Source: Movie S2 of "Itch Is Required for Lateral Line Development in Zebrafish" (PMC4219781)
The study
The authors inject zebrafish embryos with morpholinos against the itch genes, with human ITCH mRNA, or with both, and examine growth, the posterior lateral line (pLL) and its primordium, a group of about one hundred cells that travels along the myoseptum towards the tail and gives rise to neuromasts.

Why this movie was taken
It is a second control, an embryo injected with in vitro-transcribed human ITCH mRNA alone, for comparison with the vehicle control, itchb morpholino and rescue movies. The living, anaesthetised embryo, about 28 hpf, is transgenic cldnb:lynEGFP: membrane-tethered EGFP (green) outlines cells of the pLL primordium, neuromasts and interneuromast cells. Single panel; spinning-disk confocal stacks (1 µm steps) assembled in ImageJ. The caption gives a length of 60 min; the methods say one image every 3 min, but the file has 16 frames, so the exact interval is unsure. No clock, scale bar or orientation label is visible.

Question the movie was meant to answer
How do the primordium and its cells behave over this period in an embryo given human ITCH mRNA alone?

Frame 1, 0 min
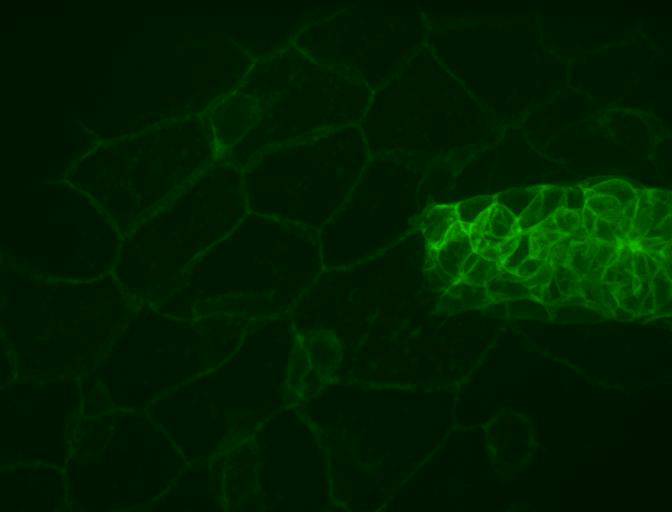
The posterior lateral line primordium is a cohesive group of about one hundred cells that migrates beneath the skin along the myoseptum, seeding the sense organs of the trunk and tail. From other work, its cells follow a stripe of Cxcl12a using Cxcr4b at the front, while Cxcr7b removes the ligand at the rear and keeps the gradient polarised. Wnt signalling maintains the leading cells, and FGF organises those behind into epithelial rosettes that are later deposited as neuromasts. Itch tags proteins with ubiquitin and, in mammalian cells, sends activated CXCR4 to lysosomes. This embryo therefore tests whether added human ITCH alone disturbs migration or cohesion.

Here the primordium is compact, its lynEGFP-outlined cells tightly packed with no stragglers. The visible end is probably the leading tip, since no interneuromast cells extend beyond it. Cells there are irregular in shape, whereas farther back membranes converge on a bright focus, as expected where apices constrict at a rosette centre. One rounded cell near the tip may be preparing to divide. The faint, large polygons are probably overlying periderm cells, with smaller rounded cells, perhaps ionocytes, at some of their borders. One frame cannot yet show movement.

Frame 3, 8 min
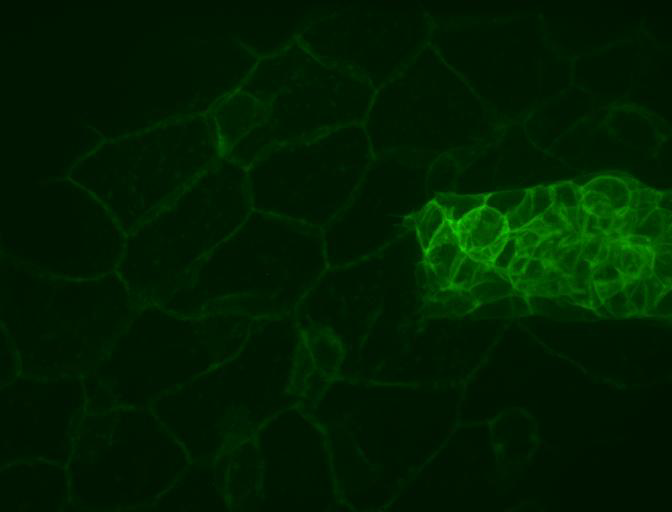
The primordium is migrating as a coherent group, and its exposed end is confirmed as the leading tip. Against the overlying skin cells, which drift slightly the other way, the front and the rounded cell just behind it advance by roughly a third of that cell's diameter, more of it in the first 4 min than in the second. The rosette focus gains a little over a quarter, so front and rear move together. No cell detaches. At the tip, fine membrane projections reach ahead, probably actin-driven filopodia or lamellipodia guided by Cxcr4b signalling.

The rounded cell, already nearly spherical at the start, keeps its size and a smooth spherical outline while travelling with its neighbours. This fits mitotic rounding, in which cortical tension and osmotic swelling make room for the spindle, although lynEGFP cannot show chromosomes and no cleavage is visible yet. A second cell at the flank farther back, domed at first, is also rounding up.

The rosette focus is now less distinct; rearranging cells or a changed plane could explain this, so I would not call it disassembly. So far, added human ITCH has not prevented migration or cohesion.

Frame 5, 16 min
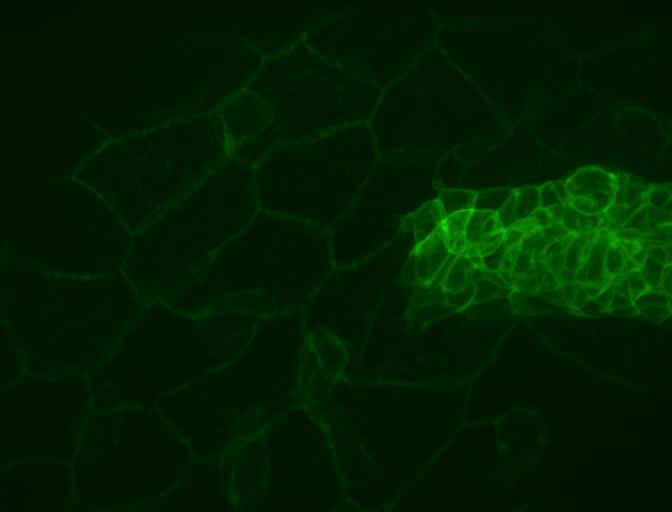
The rounded cell behind the leading tip is now dividing, or about to. Until 12 min it stayed spherical, but by 16 min it has lengthened along the migration axis, and a membrane line crosses its interior. This fits anaphase elongation, with the spindle poles separating before or during furrowing. I would call cytokinesis probable rather than complete, because an overlapping neighbour's membrane could also give that line. The second rounded cell has become a fuller sphere bulging from the flank, consistent with slightly earlier mitosis.

Migration continues while these cells round up. Against the skin, the dividing cell advances by roughly a quarter of a rounded-cell diameter, the rosette focus by about a third and the flank cell by nearly half, while the tip gains only about a fifth, although projections still reach ahead. The body of the primordium is therefore keeping up with, or closing on, its front rather than being stretched by it. Neighbours probably carry the mitotic cells along through cadherin junctions.

Farther back, membranes again converge on a central focus, though it is still dimmer than at the start. This supports an intact rosette whose apices are held constricted, probably by FGF-dependent actomyosin, and argues against disassembly. Added ITCH has not visibly blocked mitotic entry, cohesion or migration.

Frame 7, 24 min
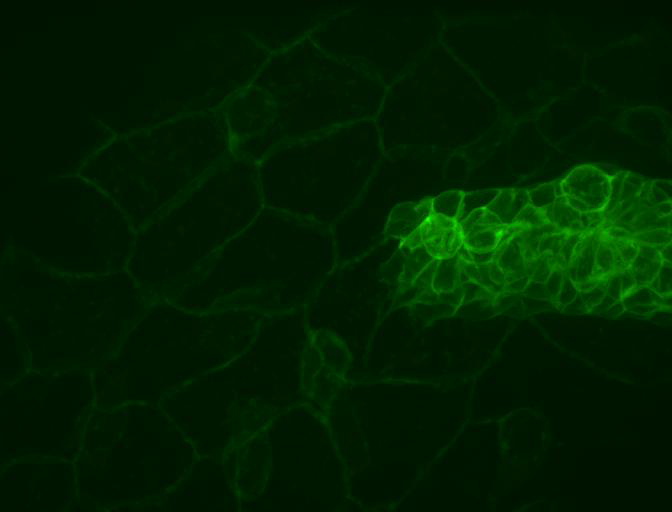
The rounded cell behind the tip has completed its furrowing, confirming that the membrane line at 16 min was probably the new boundary. By 20 min two rounded daughters lie in contact along the migration axis. By 24 min the rear one is less spherical, probably relaxing its mitotic cortex and re-spreading among its neighbours, while the front one stays round. Both remain in the group, so division adds cells that can help offset later losses to neuromast deposition. Abscission cannot be judged from lynEGFP.

The flank cell, by contrast, is still an undivided sphere, probably before anaphase. A mitotic delay is possible, but one cell is not evidence of an ITCH effect.

Migration continues: relative to the skin, the tip gains nearly half a rounded-cell diameter, the flank cell about half as much. A leading cell has pushed out a broad lobe, so some of the tip's gain is probably protrusion rather than faster collective movement. Farther back, membranes radiate clearly from the focus, supporting a persisting rosette.

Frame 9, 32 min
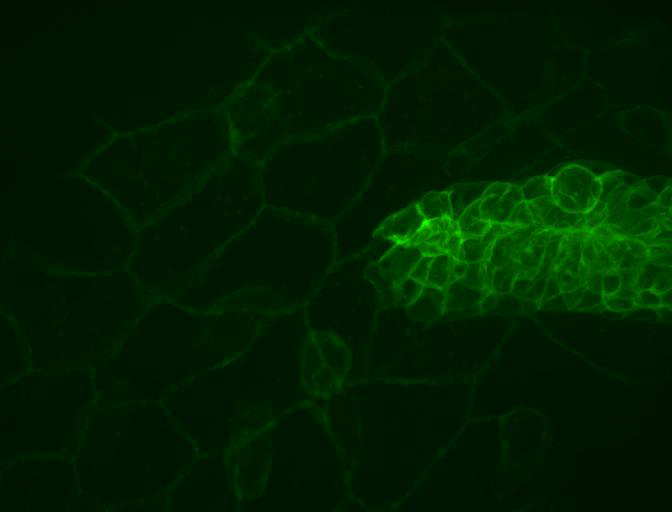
The two daughter cells behind the tip are leaving their mitotic shape and reintegrating into the primordium. Both are still fairly rounded at 28 min, but by 32 min the front one has an irregular, folded outline and the rear one can no longer be told apart from its angular neighbours. Loss of cortical tension and renewed adhesion probably drive this re-spreading.

Ahead of them, the leading cell's rounded lobe flattens, mostly after 28 min, into a tapered, forward-pointing protrusion, consistent with actin-driven spreading. The flank cell advances by about a quarter of its diameter and the rosette focus by about a third, so the rosette is carried with the group. The front daughter's centre gains less, perhaps because it is changing shape. Membranes now also align along the midline ahead of the focus, possibly apices gathering there, though a change of plane could contribute.

The flank cell remains an unindented sphere; the line inside it is already present at 24 min, so it is probably an overlapping membrane, not a furrow.

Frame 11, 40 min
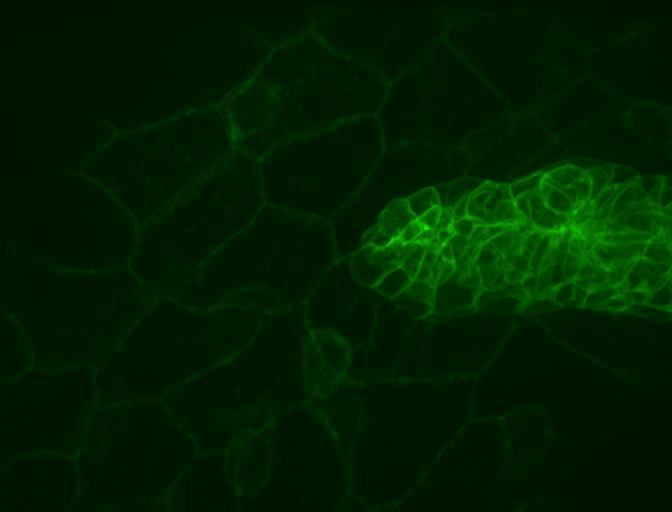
The flank cell is now probably dividing, ending its long rounded phase. It is still a single sphere at 36 min; at 40 min its outline is still nearly circular, but a curved membrane sharply bounds a rounder compartment on its forward, midline-facing side. This fits furrowing along an oblique axis, with the daughters partly overlapping in the projection. A fainter line lay near the same place earlier, so an overlapping neighbour could still mimic it. If confirmed, this cell was in mitosis for a long time rather than arrested, so added ITCH did not prevent its division.

The front daughter of the earlier division can no longer be picked out among its angular neighbours, consistent with completed reintegration. At the tip, the tapered protrusion gives way by 36 min to a broader, rounded outline. Cells on the other side of the midline, where a faint, thin sheet already reached ahead at 32 min, carry the foremost lobe by 40 min. Several leading cells therefore protrude at once rather than strictly taking turns. In other embryos, primordium cells extend lamellipodia both beneath the group and against the skin [PMC7688310].

Relative to nearly stationary skin, the flank cell again advances about a fifth of its diameter and the tip somewhat more. The rosette focus moves with them and looks tighter, suggesting sustained apical constriction, though focal plane may contribute. No cell detaches.

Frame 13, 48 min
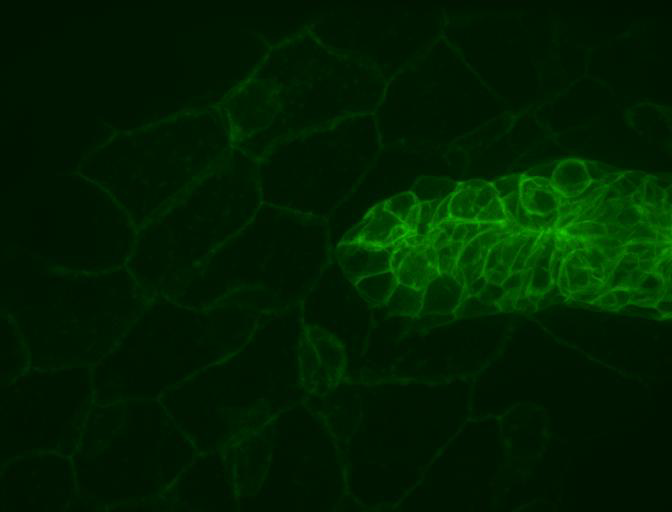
The flank cell has completed furrowing, confirming the division inferred at 40 min: two rounded daughters lie in contact by 44 min and are still there at 48 min. They lie obliquely, one forward and nearer the midline, the other behind at the flank. The forward daughter gains an angular outer border, probably as it re-adheres and its cortex relaxes, while the rear one remains spherical. Its long rounding therefore ended in division, not arrest.

On the opposite side just behind the tip, another cell looks rounder and larger from 44 min. It may be entering mitosis, though overlapping membranes could mimic this.

Leading cells now converge into a pointed front, replacing the single-sided lobe, probably through renewed actin-driven protrusion. Relative to the skin, the rosette focus advances by about a quarter of the former flank cell's diameter and the tip by rather more, about a third. The group still moves as a unit, with the extra gain at the front probably coming from protrusion. The focus persists and no cell detaches.

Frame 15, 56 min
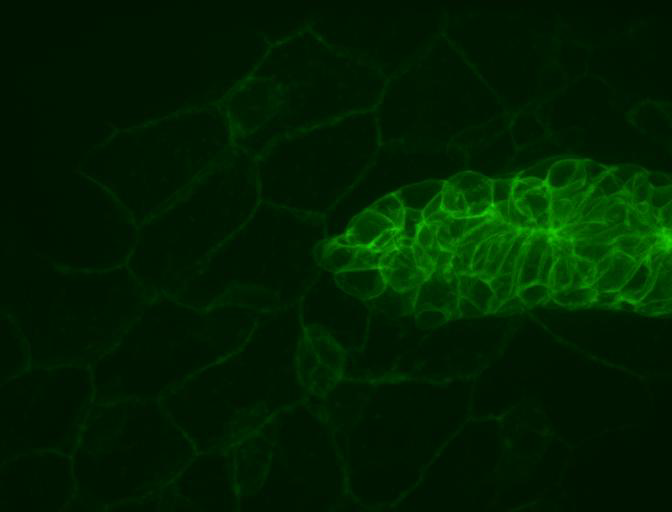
The rosette's epithelial order is becoming clearer as the primordium continues to migrate. On one side, slender cells line up against the midline just ahead of the focus, consistent with apicobasal elongation and apical constriction, probably under FGF control. A second focus at the trailing edge of view, now with radiating membranes, is probably an older rosette. Sharper focus may add to this clarity.

Relative to the skin, the rosette focus advances by about a sixth of the former flank cell's diameter. The tip gains about a third of a diameter, spread over both halves of the interval, and leading cells push out a rounded lobe after 52 min. The tip's surplus over the rosette is therefore probably protrusion, not faster group travel.

The rear flank daughter loses its spherical shape and is probably reintegrating as its sister did. The suspected mitotic cell behind the tip stays round without a clear furrow; another between it and the flank daughters, on their side, bulges into a rounder shape by 56 min, but mitosis is unproven. No cell detaches, so added ITCH has not visibly disrupted cohesion, rosette organisation or migration here.

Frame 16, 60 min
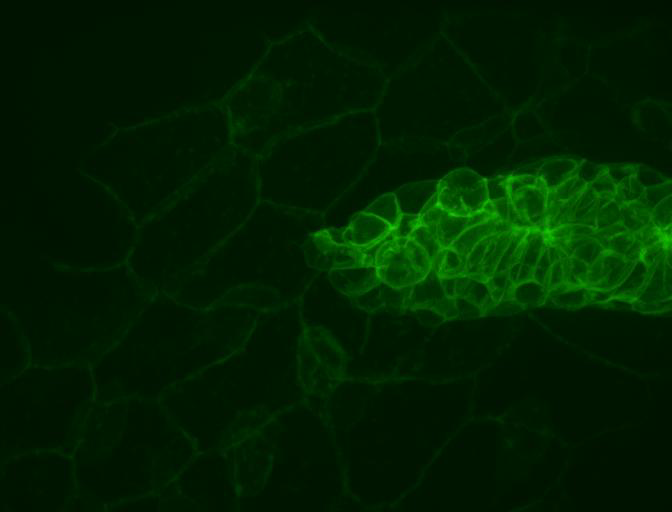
Two more cells are now probably entering mitosis. The suspected one behind the tip sharpens from an overlapped outline into a nearly complete sphere, and the one nearer the flank daughters rounds further and bulges beyond its neighbours. Rising cortical tension and osmotic pressure would produce this shape. The short membrane line inside the flank cell does not cross it, so neither cell shows a furrow. Proliferation thus probably continues in the front half, where Wnt activity is known to support it.

The rear flank daughter flattens further along the border, and its sister is more angular, supporting reintegration of both.

The rosette focus and its slender, converging cells advance slightly against the skin. The tip gains somewhat more as leading cells extend a narrow, ragged protrusion in place of the rounded lobe.

Over the hour, this ITCH-injected primordium migrates, divides and keeps its rosette without visibly shedding cells. Whether its speed is normal requires comparison with the vehicle control.

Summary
The posterior lateral line primordium travels beneath the skin as one adherent epithelial group. From other work, Cxcr4b guides its front along Cxcl12a, while Wnt maintains leading cells and supports their proliferation [PMC4596637], and FGF organises rosettes behind.

Here it advanced throughout. Against the skin, the rosette focus moved about two rounded-cell diameters in the hour; the tip gained about two and a half, the surplus probably being protrusion. Leading cells changed repeatedly between lobes and points. The primordium also proliferated while moving. A cell behind the tip, nearly spherical from the start, elongated by 16 min, formed two daughters by 20 min and rejoined its neighbours between 32 and 40 min. A flank cell rounded up from about 8 min, stayed round to 36 min, divided by 44 min, and its daughters were flattening by 60 min. Two more cells rounded by 60 min without furrowing. The rosette focus blurred at 8 min and gradually regained its brightness by about 40 min, and slender cells converged on it by 56–60 min. A second, probably older, rosette was carried into view. No cell visibly detached.

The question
This movie answers the question partly. In this ITCH-injected embryo, the primordium migrates forward as a cohesive group (compare 0, 16, 32, 48 and 60 min), its front remains protrusive, cells complete division (16–24 and 40–48 min), and a rosette persists (0, 32, 48 and 60 min). Added human ITCH therefore causes no obvious arrest, scattering or rosette loss here.

The companion movies support this. If magnification and interval are the same, which is not stated, this primordium covers roughly four-fifths of the distance of the vehicle control and about as much as the rescued embryo, whereas the tip in the itchb morphant hardly advances. One embryo per group cannot show whether the difference from the control is an ITCH effect or ordinary variation. The movie also does not show ITCH protein level, Cxcr4b abundance or neuromast deposition, and most of the trailing region lies outside view.

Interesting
Rounding before division can be long. The flank cell stayed round for about 28 nominal minutes. The first cell was already round when filming began, so its 12 or more minutes before elongation are only a minimum and the two cannot be ranked. Long rounding is not peculiar to added ITCH: a tip cell in the vehicle control stays round from about 16 to 36 min before dividing, and a cell in the rescued embryo stays round for about half an hour. Confidence is moderate for the long rounding, very low for an ITCH cause. Histone-reporter imaging of many divisions, with and without ITCH, would test it.

Leading-cell protrusion may be intermittent and shared. Lobes and points succeed one another at 24, 32, 40, 48, 56 and 60 min, and cells on both sides of the midline protrude together at 32–40 min, so strict turn-taking is unlikely. Some lobes could be blebs; in other work, blebs replace lamellipodia when the overlying skin is removed [PMC7688310]. Confidence is moderate for the shape changes, low for mechanism. Mosaic actin reporters and Cxcr4b perturbation would help.

A membrane seam runs ahead of the rosette focus at 32 and 48 min, before slender cells line up there. Apical surfaces may gather along a line before focusing to a point; elsewhere, rosette cells usually constrict to a single focus through apical RhoA and myosin activity [PMC10820872]. A similar seam appears in the rescued embryo. Confidence is low to moderate, since focal plane changes could contribute. ZO-1 and myosin reporters in three dimensions, with FGF inhibition, would test this.

